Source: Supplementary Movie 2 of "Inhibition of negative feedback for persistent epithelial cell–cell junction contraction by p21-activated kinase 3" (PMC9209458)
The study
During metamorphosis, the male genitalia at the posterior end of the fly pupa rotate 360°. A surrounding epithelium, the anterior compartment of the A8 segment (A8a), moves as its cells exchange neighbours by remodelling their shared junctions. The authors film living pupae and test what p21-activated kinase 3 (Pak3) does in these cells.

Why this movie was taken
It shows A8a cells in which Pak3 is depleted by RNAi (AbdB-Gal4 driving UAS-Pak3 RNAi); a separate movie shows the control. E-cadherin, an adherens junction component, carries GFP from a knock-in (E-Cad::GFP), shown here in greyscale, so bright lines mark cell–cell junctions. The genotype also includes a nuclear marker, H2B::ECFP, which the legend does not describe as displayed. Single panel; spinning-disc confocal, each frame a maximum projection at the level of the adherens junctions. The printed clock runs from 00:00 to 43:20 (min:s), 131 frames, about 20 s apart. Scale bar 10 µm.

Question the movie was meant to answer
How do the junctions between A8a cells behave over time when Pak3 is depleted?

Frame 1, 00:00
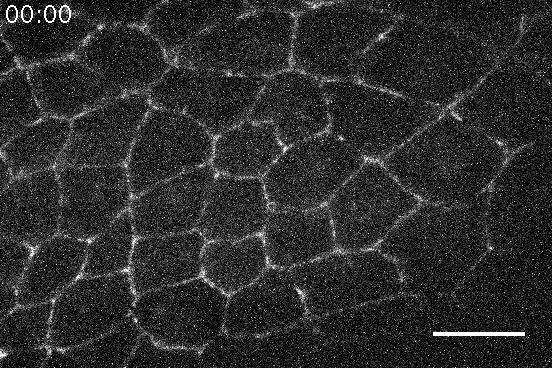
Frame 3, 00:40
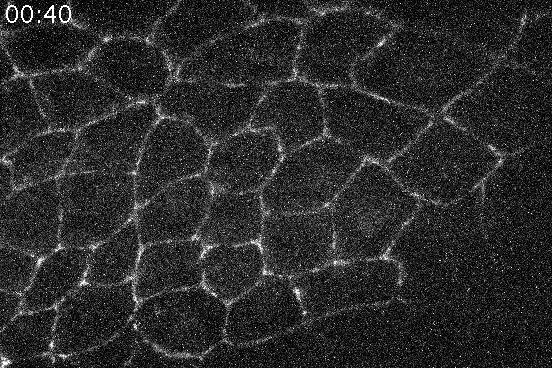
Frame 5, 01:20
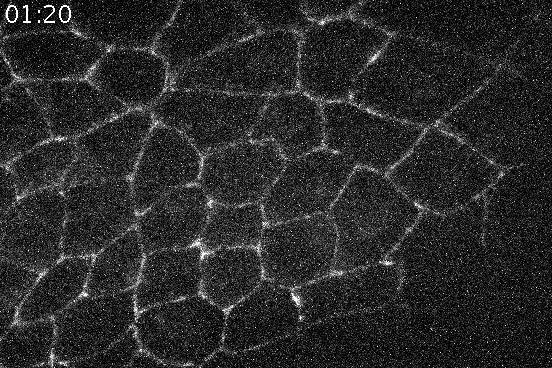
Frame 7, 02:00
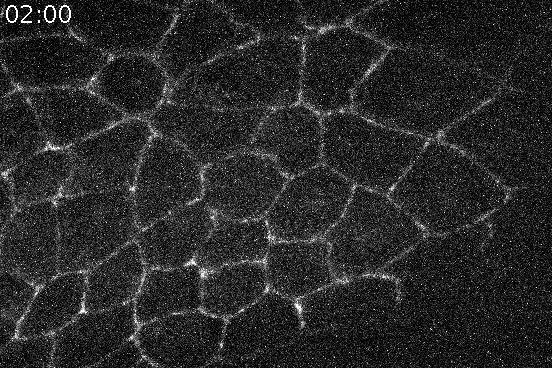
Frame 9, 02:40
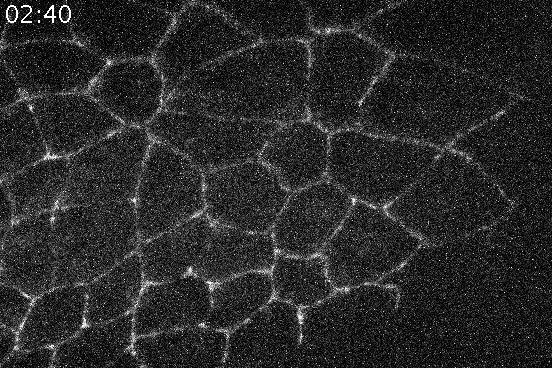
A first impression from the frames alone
Junctions shrink to or near a four-way point, then regrow between the same cells. Seen: one contact goes from about 5.6 µm to a point (about 12:00) and back to about 3.5 µm (18:20). Another goes from about 5 to 2 µm and recovers to about 5 µm. A third goes from about 5.5 µm to almost nothing (33:00) and back to about 7 µm (37:00). The first stays four-way for about five minutes. Known: productive neighbour exchange needs shrinkage and then growth in the new direction. Inference: shrinkage works without Pak3, but choosing or holding the new direction may fail. The control also shows one reversal, so the difference may lie in frequency.

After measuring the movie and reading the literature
Shrinking cell contacts regrow between the same cells
In one movie of fly tissue lacking Pak3, contacts between neighbouring cells shrink almost or fully to a point and then grow back between the same two cells, a failed neighbour exchange that the source paper already describes, plots and counts.

First, what could not be tested: there is no second full-field Pak3 RNAi E-cadherin movie, and this movie carries no myosin or actin signal, so neither repetition nor cause can be checked here.

Epithelial cells exchange neighbours by shrinking one contact to a point where four cells meet, then growing a new contact across it. The reader saw contacts in Pak3-depleted A8a cells shrink to or near that point and regrow between the original cells. That is in the pixels. I followed cells through time and measured contact lengths. The contact above the formerly hooked cell fell from 5.2 µm to zero at about 12:00-12:40, stayed at or near four-way for about five minutes, and was 3.3 µm again at 18:00; the perpendicular pair never gained more than 0.3 µm. The expanding cell's contact with the large cell above fell from 5.4 to 0.2 µm (33:20) and rose to 7.1 µm. The reader's second contact, as I assign it, only reached 1.7 µm.

By one rule, 3 of 28 tracked RNAi junctions reversed (5 episodes), against 0 of 24 and 0 of 30 in two overlapping parts of the control movie. The contrast depends partly on threshold: only 2 episodes go below 0.5 µm, and the loosest limit gives 2 control events. The control also shows one completed exchange. This is one movie against one, unmatched for cell size and stage.

The interpretation fails as the main effect. The paper cites this movie for junctions that return to their original direction. It separates junctions that fail before a four-way vertex from those that fail to resolve one. In 289 RNAi junctions the first class rises to about 26% from about 3-4% in control, while the second is unchanged at about 3-4% (P = 0.80; heights by eye). So failure mostly precedes the four-way stage. The first contact here is probably one of the rare second class, and a single junction cannot outweigh that count.

I had held repeated cycling of one contact as possibly unreported. It is reported: Fig. 2g and Fig. 3b plot single Pak3 RNAi junctions shortening and re-extending several times, with actin protrusions and split myosin cables marked. Supplementary Fig. 3 shows one in images, and Fig. 5a shows that extra E-cadherin lowers the shortening defect. Reversal at four-way vertices is also known in the fly notum.

The observation is real and ordinary for this genotype; little remains as new.

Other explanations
(1) Reader's reading, that shrinkage works without Pak3 and choosing or holding the new direction fails. For: contact 1-2 stayed at or near four-way for about 5 min (1 episode of 5). Against: growth defects are not raised in RNAi (P = 0.80, 289 versus 280 junctions), while failure before four-way is strongly raised and remodelling drops to <10%. The direct test, myosin and actin at this four-way stage, cannot be run on this movie. 0.03 as the main effect.
(2) Ordinary reversible fluctuation exposed by weak directed exchange, as in the notum. For: two contacts cycle twice; control also dips at the loosest threshold. Against: no control events at the other thresholds tried. Compatible with the best explanation; 0.3 that it contributes.
(3) Segmentation error. Against: raw and denoised crops agree. For: it did happen in the control, and the 45-48 and late 1-2 events are less sure. 0.03 for contacts 1 and 3.
(4) Passive stretch as cells move or expand: not measured, not excluded.

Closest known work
PMC9209458 (source, passages read, checks, figures 1-5 viewed): same phenotype, same movie, quantified, including repeated cycling (Fig. 2g, 3b). It places the main defect before the four-way stage. Nothing of substance is left as new.
PMC5703647 (Curran et al. 2017, passages read): in the notum, cells reaching a four-way vertex often failed to exchange and the lost junction re-formed; Rok RNAi raised reversal. Same behaviour, different tissue, no Pak3.
PMC6894751, PMC5516087, PMC11500814: abstracts seen only, not opened.

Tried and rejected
Unseeded watershed oversegmented and was replaced by hand-seeded tracking. Automated 'lost contact' counts were rejected because cells leaving the frame mimic loss. Apparent control exchanges 3-7/5-11 and 7-19/10-11 were a false split of one cell; the control was recounted after merging and still gave 0 at the main threshold. Repeated cycling as a new finding was rejected after opening Figs 2 and 3. The reader's second contact was rejected as a near-four-way event, minimum 1.7 µm. Movies 5 and 6 rejected as replicates. One control run gave no output and was repeated.

